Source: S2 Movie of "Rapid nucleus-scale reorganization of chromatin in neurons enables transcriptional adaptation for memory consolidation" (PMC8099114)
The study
The authors image fluorescently tagged histones in mouse neurons, in culture, brain slices and living animals, to ask how chromatin is arranged within the nucleus when neuronal activity or behavioural experience changes.

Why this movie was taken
It is part of the culture experiments. Primary cortical neurons from newborn mice (14-16 days in vitro) express H2B::mCherry, a tagged core histone that labels chromatin (shown in grey). Live spinning-disk confocal imaging, one time point every 10 min; the printed clock runs from -10 to 120 min, with treatment at 0. Three columns of five example nuclei: Control (black), Cocktail (red; bicuculline plus neuromodulatory receptor agonists, used to raise network activity) and Cocktail+BDM (blue; BDM, 20 mM, impairs myosin ATPase activity but can have other effects). Beside each nucleus a plot builds up its Granularity Index, a Fourier-based measure normalised to time 0; larger means a more uneven, granular signal. Scale bar length not stated.

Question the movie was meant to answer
Does the distribution of labelled chromatin within single nuclei change over time, and does this differ between the three conditions?

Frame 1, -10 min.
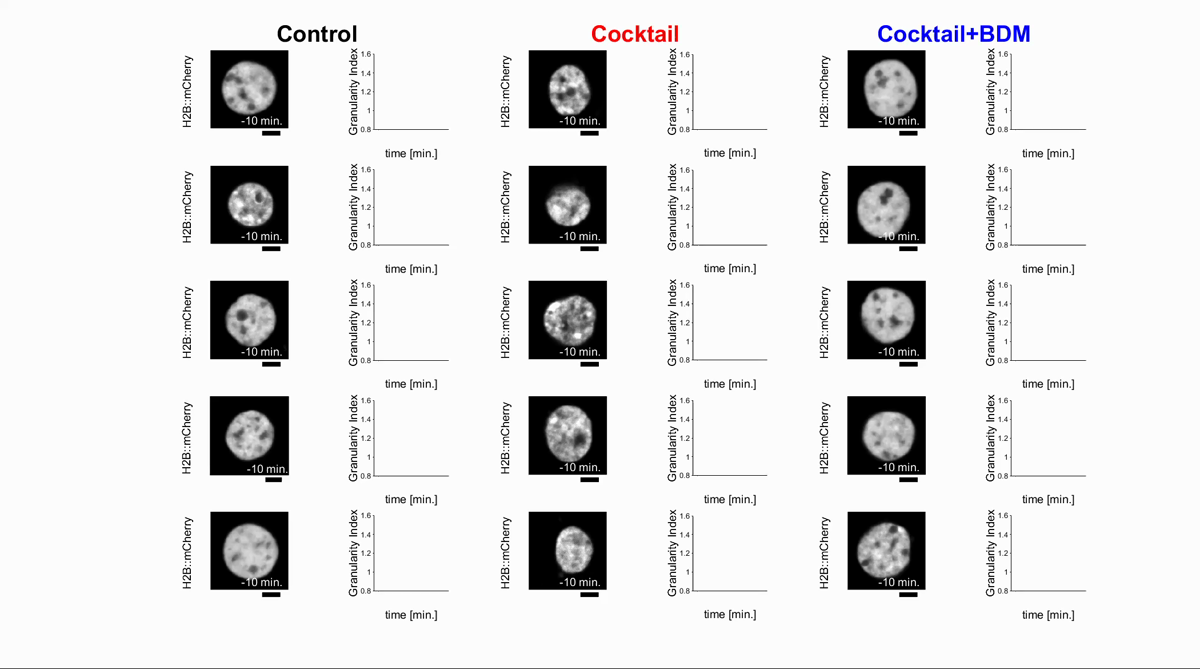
These are nuclei of cortical neurons that have left the cell cycle, so any chromatin rearrangement here must occur within interphase nuclei. H2B::mCherry is built into nucleosomes, so its brightness reports local chromatin density. The bright foci are probably chromocenters, the clustered pericentromeric heterochromatin typical of mouse cells, while the rounded dark holes are probably nucleoli and other chromatin-poor compartments. The grey between them is more loosely packed chromatin.

In cultured networks, GABAergic inhibition restrains firing. Bicuculline blocks GABA-A receptors, and the receptor agonists should add neuromodulatory drive; in hippocampal neurons, calcium signals pass freely from the cell body into the nucleus (PMC1950097), where they can switch on activity-dependent genes. The experiment asks whether chromatin is redistributed alongside this, and whether BDM, which impairs myosin ATPase but is not specific, alters the response.

Ten minutes before treatment, the nuclei already differ. Most Control and Cocktail+BDM nuclei have fairly even chromatin broken by dark holes. Among the Cocktail examples the first, second and fifth are small, while the first and third are clearly uneven and the second looks blurred; the third and fourth match Control nuclei in size, and the second Control nucleus is itself small and clumpy, so the groups overlap. This cannot be a response to a treatment not yet given; it probably reflects neuronal subtype, maturity, prior activity, reporter level or focal plane. Each nucleus must therefore be judged against its own baseline, and the granularity plots are still empty.

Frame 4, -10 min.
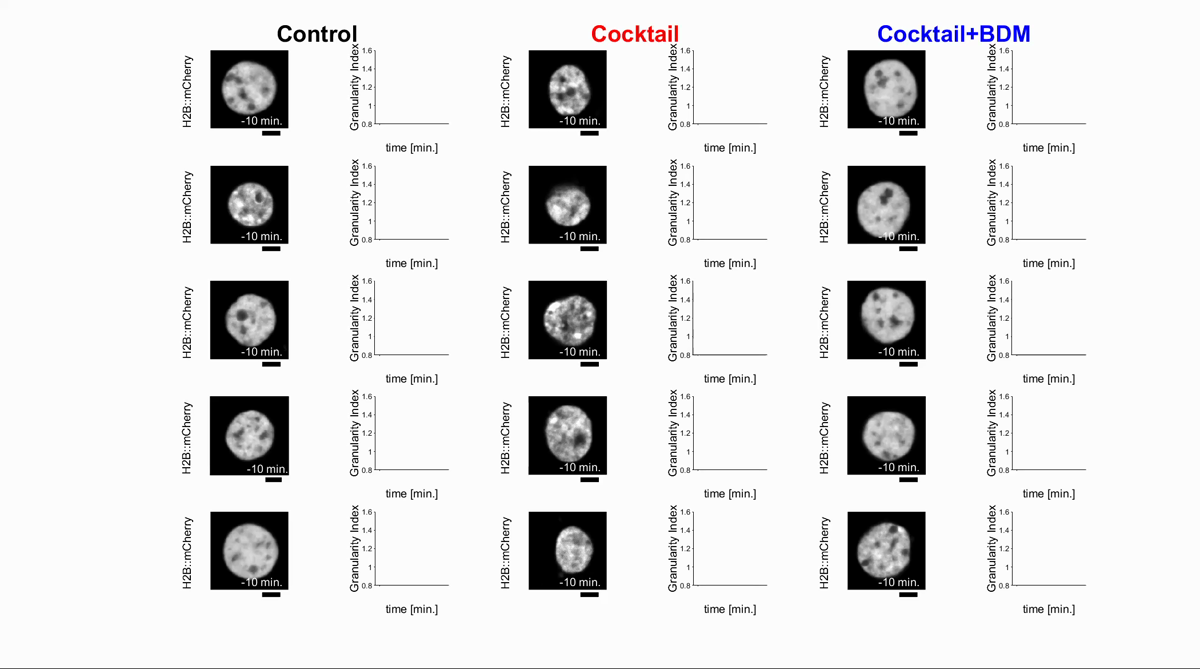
The neurons are still at their untreated baseline. The clock remains at -10 min and every nucleus keeps the same chromocenter-like foci, dark compartments and outline, so this is the same time point held on screen, and no biological time has passed. The unchanged pattern therefore cannot be taken as evidence that chromatin is stable: in living interphase nuclei studied elsewhere, chromatin jiggles locally within seconds, and none of that motion could appear here.

The granularity plots are still empty, so there is no measure yet of how much each nucleus drifts without treatment. The step from -10 to 0 min will give the only pre-treatment comparison, and a single interval is a thin estimate of spontaneous drift, nuclear rotation or focus change. The Control nuclei will have to carry most of that burden later.

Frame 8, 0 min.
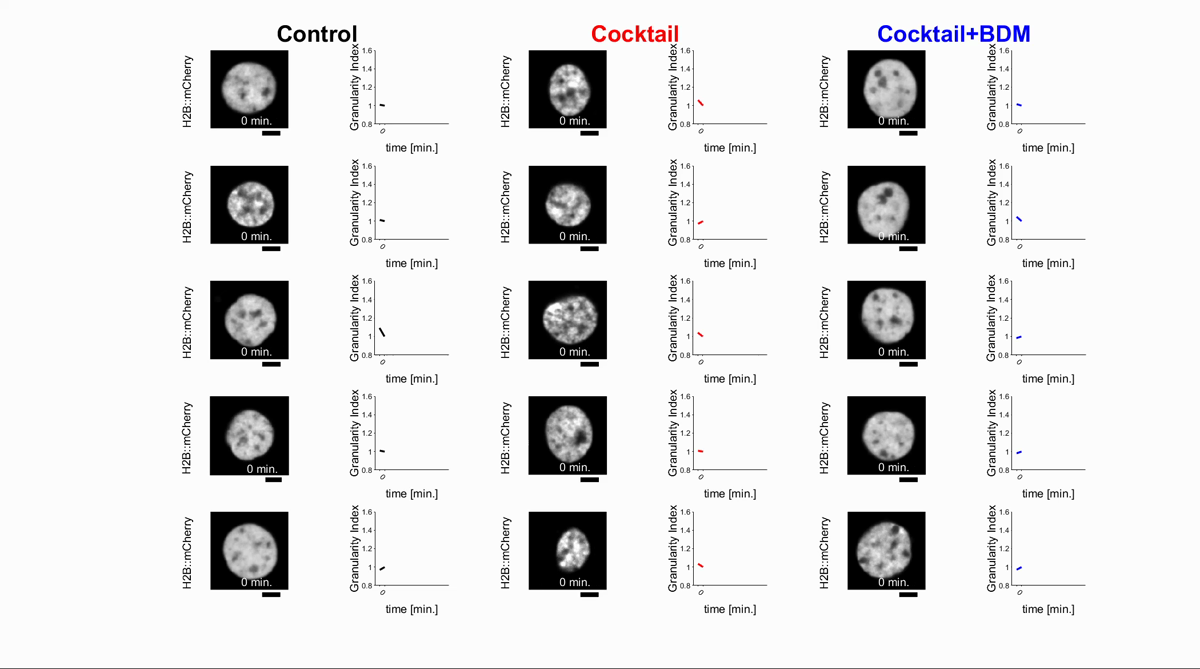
Untreated neuronal nuclei already change their appearance within 10 min. In the third Control nucleus the large chromatin-poor hole, probably a nucleolus, gives way to several smaller dark patches, and the second Control nucleus shows a new arrangement of clumps. The fifth Cocktail nucleus presents a smaller, clumpier profile. Nucleoli and chromocenters usually persist in interphase neurons, so these nuclei have probably rotated or shifted relative to the optical section; some real chromatin movement may add to this. Most Cocktail+BDM nuclei keep recognisable dark compartments.

The granularity traces give a first measure of this drift: most move by only a few percent, while the third Control nucleus falls from about 1.08 to 1. The clumpier-looking fifth Cocktail nucleus also falls slightly, so visual coarseness and the index need not agree. Every trace meets 1 at time 0 by normalisation, which hides the groups' different starting textures. A later response should be sustained, shared across nuclei and larger than this scatter.

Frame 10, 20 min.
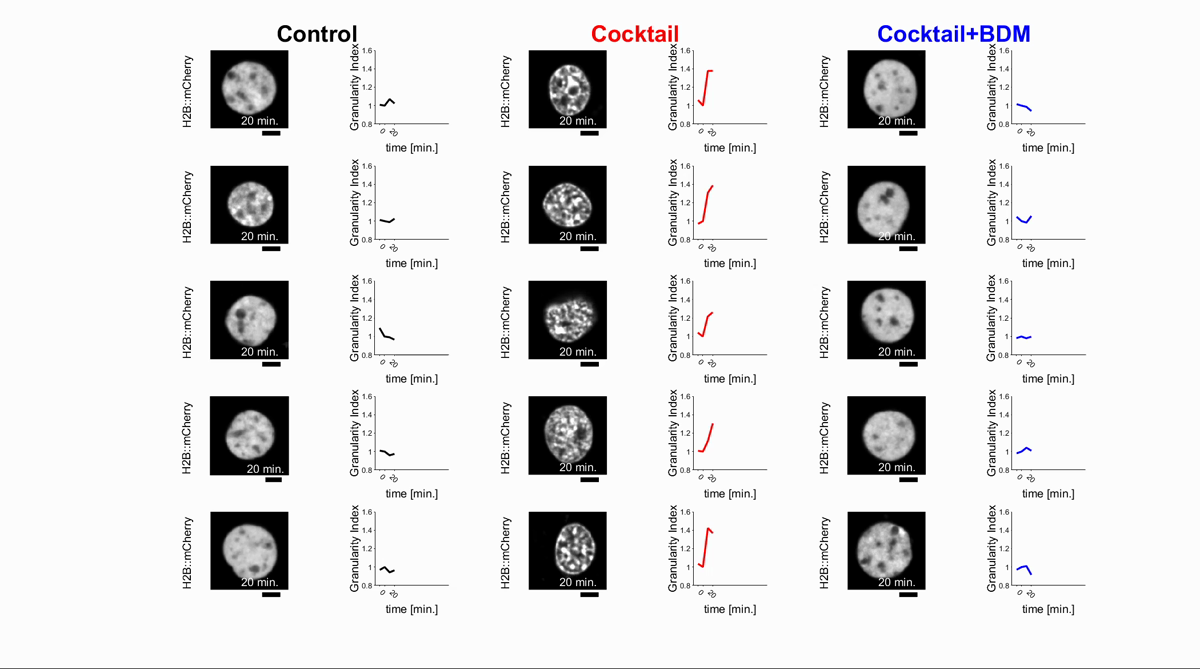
Chromatin in the Cocktail neurons condenses into a sharp network of small clumps within 10-20 min of treatment. Previously diffuse H2B::mCherry gathers into bright clumps and strands separated by dark, chromatin-poor channels, and the first, second and fifth nuclei also gain a bright rim, probably chromatin at the lamina. This is too fast for new histone synthesis to be a likely cause, so existing nucleosomes have probably packed closer together.

Timing varies: the first and fifth nuclei reach about 1.4 by 10 min, after which the first holds and the fifth already eases slightly; the second and third rise mostly by 10 min and a little more by 20; the fourth climbs mainly between 10 and 20 min, to about 1.3. All five rise well beyond baseline drift. The fifth also shows a larger profile than at 0 min, so a focus shift may contribute there, but it is clumpier than in either baseline view.

Control and Cocktail+BDM nuclei stay within roughly 0.9-1.1. The third Control nucleus regains its large hole in the same place, so its change at 0 min was probably a shift of optical section, not rebuilt chromatin. Altered nuclear ions, calcium or actomyosin forces could drive the compaction. In HeLa cells, ATP depletion compacts chromatin reversibly within 10 min, probably by freeing polyamines and divalent cations (PMC3694102), so the energy cost of intense firing is another candidate. BDM's effect fits a myosin requirement, but BDM might instead dampen firing or calcium entry.

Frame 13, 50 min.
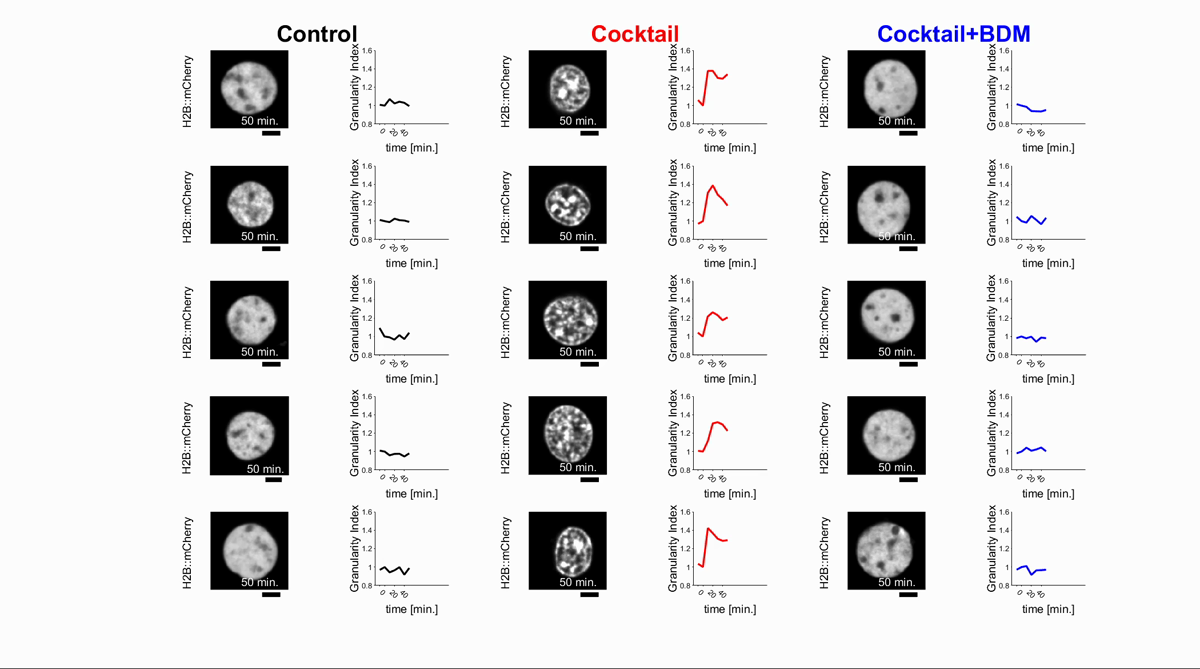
The stimulated neurons keep their chromatin strongly condensed, but its arrangement is changing from many fine grains to fewer, larger clumps. Cocktail granularity peaks between 10 and 30 min and then eases: the second nucleus falls furthest, from about 1.4 to 1.2, while the first dips to about 1.3 and partly recovers. All five remain above their baselines.

This decline is not simply loosening. In the second and fourth nuclei the contrast between dense and chromatin-poor regions is still higher at 50 min than at 20 min, and in the fifth it peaks near 40 min, all while or after their index falls. In the second, third and fifth the clumps become about a fifth to a quarter wider, and the second has wider chromatin-poor spaces and a clear bright rim. Small condensed domains are therefore probably merging, which would lower an index sensitive to fine texture. The first nucleus differs: its contrast falls modestly, through partial relaxation or a shifted optical section.

Control and Cocktail+BDM nuclei still fluctuate around 0.9-1.05, with diffuse chromatin around dark compartments. BDM is therefore associated with an absent response through 50 min rather than one delayed by a few minutes, but its target remains unresolved.

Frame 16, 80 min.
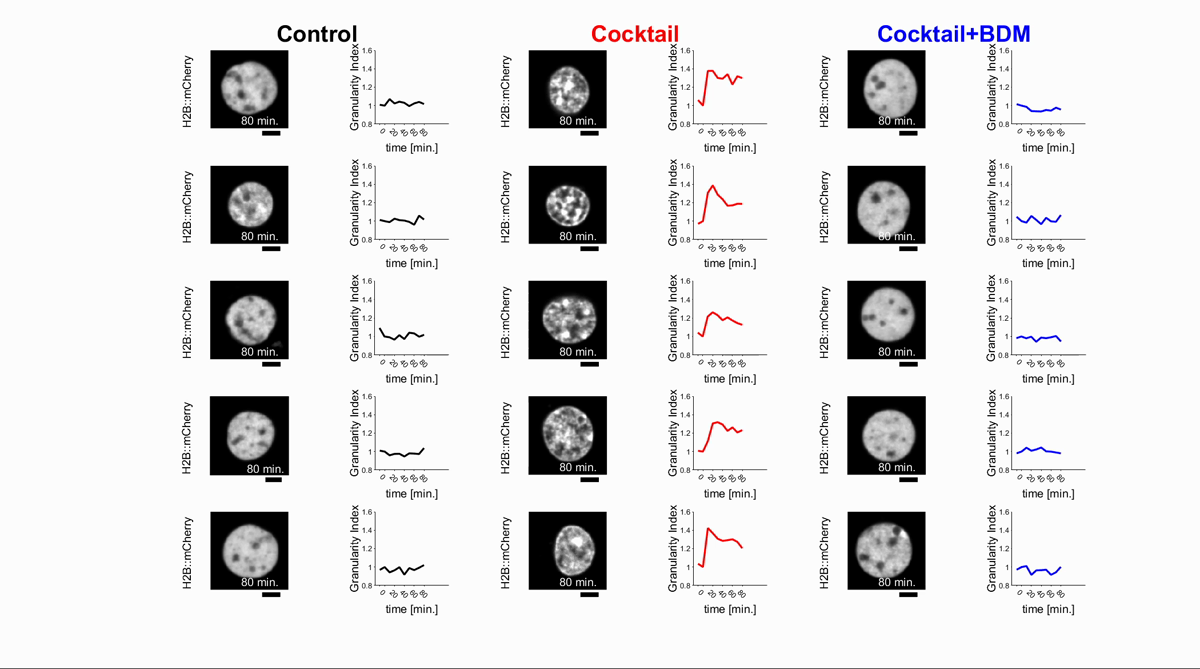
Chromatin in the stimulated neurons is now decondensing, at a much slower pace than it compacted. In the third, fourth and fifth Cocktail nuclei, diffuse H2B::mCherry refills the dark channels between clumps. The fifth changes most: its channels begin to fill by 60-70 min, and by 80 min its chromatin is nearly as even as before treatment, in a slightly broader profile, yet its index has only dropped from about 1.3 to 1.2. The third nucleus's index slides from about 1.2 to 1.13, near the edge of baseline drift. Because contrast between dense and sparse chromatin is now falling, real loosening fits this interval better than continued merging of domains, although a focus shift could add to the fifth's change.

The second nucleus lags. It keeps discrete clumps and a bright rim, and its index stays near 1.18, but its dark channels are beginning to lighten. The first fluctuates between about 1.23 and 1.32 as large rounded voids enter its section at 70 min and leave again at 80, so much of that scatter is probably optical. Each cell's firing, calcium or nuclear ions may adapt at their own rate, but none is measured here.

Control and Cocktail+BDM nuclei still only wander around 1, so BDM-treated neurons show no late compaction by 80 min.

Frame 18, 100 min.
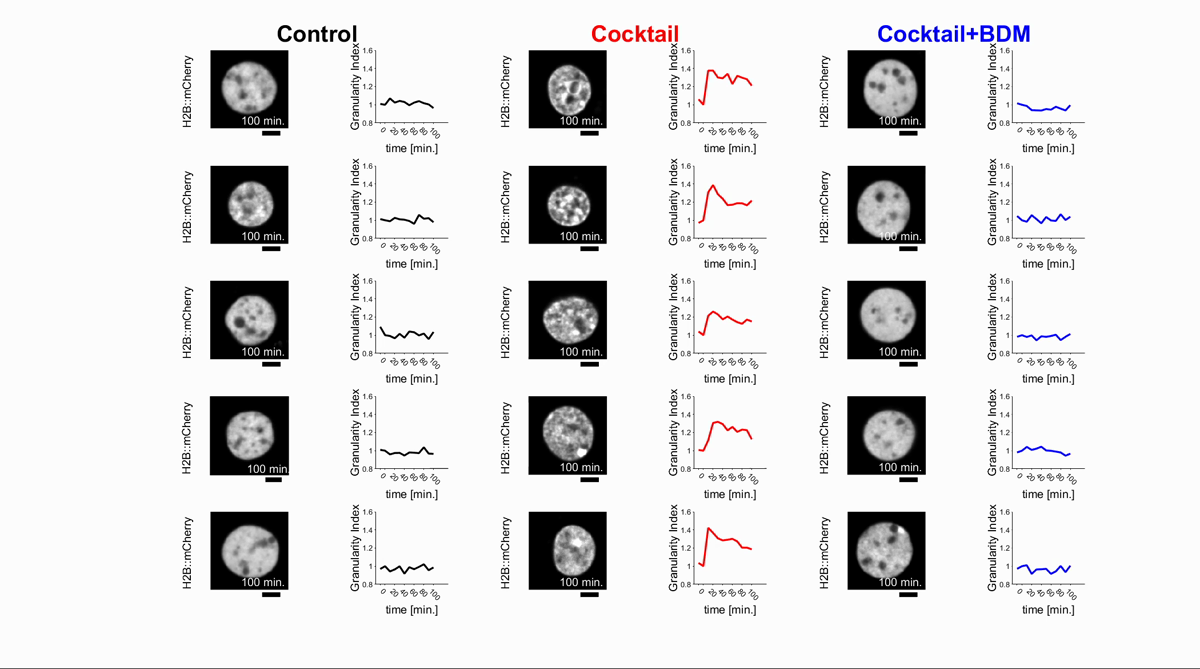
The stimulated neurons go on relaxing their chromatin, and now all five take part. In the fourth Cocktail nucleus, diffuse H2B::mCherry fills in between clumps and the index drops from about 1.22 to 1.13, almost entirely after 90 min; a bright peripheral focus comes into view at the same time, so its optical section has also shifted. The fifth, now smooth, eases only to about 1.18. The second, the slowest to relax, loses much of its clump contrast, with paler channels and a weaker rim, although its index stays near 1.2. The third continues to even out in the images, even as its index ticks up to about 1.15-1.17. The index therefore does not follow clump contrast closely at this stage.

The first nucleus gives the clearest test of focus. Its large rounded voids, probably nucleoli edged by perinucleolar heterochromatin, are back in view at both 90 and 100 min, so the section is similar, yet the clumping around them fades and the index falls from about 1.28 to 1.22. That favours real loosening.

The third Cocktail+BDM nucleus shows quite different dark compartments at each time point, probably through rotation or focus shift, yet its index moves only about 5%. Such shifts are therefore unlikely to explain the original Cocktail rise, though coarser nuclei may be more sensitive to them. No late compaction appears with BDM.

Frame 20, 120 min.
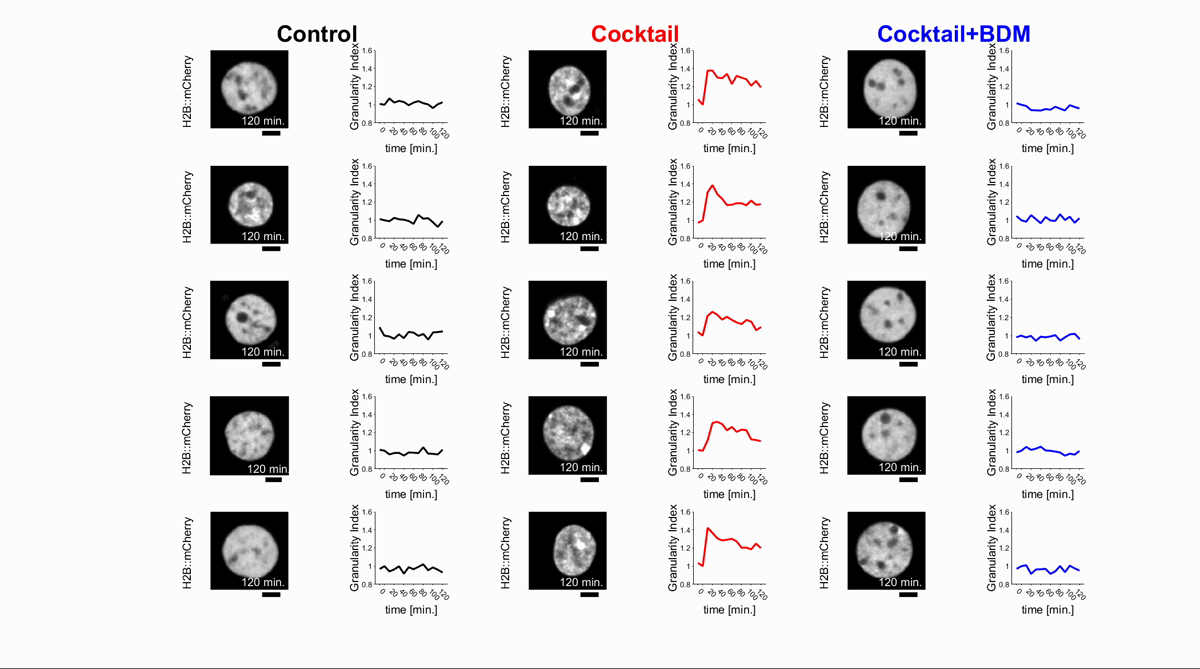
Over two hours, the stimulated neurons compact their chromatin within 10-20 min and then release it slowly, almost completely by eye. In four Cocktail nuclei the contrast between dense and sparse chromatin is now close to its pre-treatment level, and even the second, the last to relax, keeps only mild clumping and a faint rim. The granularity index remains higher: the third touches about 1.06 and ends near 1.09, overlapping baseline drift, the fourth eases to about 1.1, and the first, second and fifth end near 1.2, brief rises in the first and fifth at 110 min not having lasted. A somewhat finer texture than at baseline may keep the index up in several nuclei. The fourth's bright peripheral focus, probably dense heterochromatin, persists.

Because the cocktail is not shown being removed, this relaxation may reflect adaptation of firing, calcium or nuclear ions, and any residual compaction may reflect continued drive. In cultured cortical neurons chromatin compaction can also precede apoptosis (PMC9359995), but these nuclei loosen again without shrinking or fragmenting, which favours a reversible response.

Control and Cocktail+BDM nuclei finish between about 0.93 and 1.05, their dark compartments shifting without sustained coarsening. BDM thus accompanies a missing response throughout, consistent with a myosin requirement. Reduced neuronal activity remains an alternative, since no activity readout is shown.

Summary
Neurons package DNA into nucleosomes, so H2B::mCherry brightness reports local chromatin density: dense foci, probably chromocenters, within looser chromatin and around dark compartments, probably nucleoli. Between -10 and 0 min, untreated nuclei mostly drift by a few percent; the third Control nucleus falls about 8% as its large hole leaves view, but the hole returns by 10 min, which points to a shift of optical section.

After the cocktail, all five nuclei compact their existing chromatin into small clumps and strands separated by chromatin-poor channels. Granularity peaks near 1.25-1.4 at 10-30 min. In several nuclei the clumps then grow larger and stay at high contrast until about 40-50 min although the index is already easing. From then on diffuse chromatin refills the channels, earliest in the fifth nucleus and latest in the second. By 120 min clump contrast is near baseline in four nuclei, while indices still read about 1.1-1.2. Control and Cocktail+BDM nuclei fluctuate around 0.9-1.1 without sustained coarsening.

Probably, heightened firing alters nuclear calcium, other ions, energy supply or actomyosin forces and so compacts chromatin, with later adaptation allowing release. The movie measures none of these steps, and BDM could block any of several.

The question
Yes: labelled chromatin redistributes within single nuclei, and the conditions differ. The movie shows this clearly for these examples. At 0 min all traces equal 1 by normalisation; by 20 min all five Cocktail nuclei have risen, and at 50 min their clumping is obvious while the other columns stay near baseline. The 80 and 120 min frames show slow recovery, nearly complete in clump contrast but partial by the index. In another recording from this study, three nuclei followed untreated for 80 min stay near 1 and then rise after the cocktail, so the change also appears when nuclei serve as their own controls.

The cause is only partly answered. Five chosen nuclei per condition cannot establish how common the response is, three of the Cocktail nuclei start smaller than most Controls, there is no BDM-alone group, and neuronal activity is not shown. BDM's effect is consistent with a myosin requirement but does not prove one; in other cortical cultures 20 mM BDM alone raised the share of necrotic-like nuclei over 6.5 h, and its unspecific effects could not be excluded (PMC9359995).

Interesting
First, compaction takes 10-30 min but release takes about an hour or more, and nuclei recover differently: the fifth is nearly even by 80 min, the second still clumped at 100. I am confident of the asymmetry, unsure of the cause. In HeLa cells, restoring ATP reverses compaction within 10 min (PMC3694102), so slow release here may mean that the drive itself fades slowly. Imaging nuclear calcium and ATP alongside H2B, then washing out the cocktail or silencing firing with tetrodotoxin, would separate these.

Second, stimulated nuclei show a bright rim, clear in the second and fifth at 50 min and weaker by 120. Chromatin may gather reversibly at the lamina; I am moderately sure of the rim, less of its meaning. Three-dimensional imaging with lamin B1 and heterochromatin markers would test it.

Third, the index and the visible clumping part ways: in the second nucleus contrast climbs while the index falls between 20 and 50 min, then fades while the index holds near 1.2. Merging of small domains and a finer residual texture could explain this; my confidence in that explanation is moderate. Measuring domain size and density contrast separately, in focus-matched stacks, would test it.

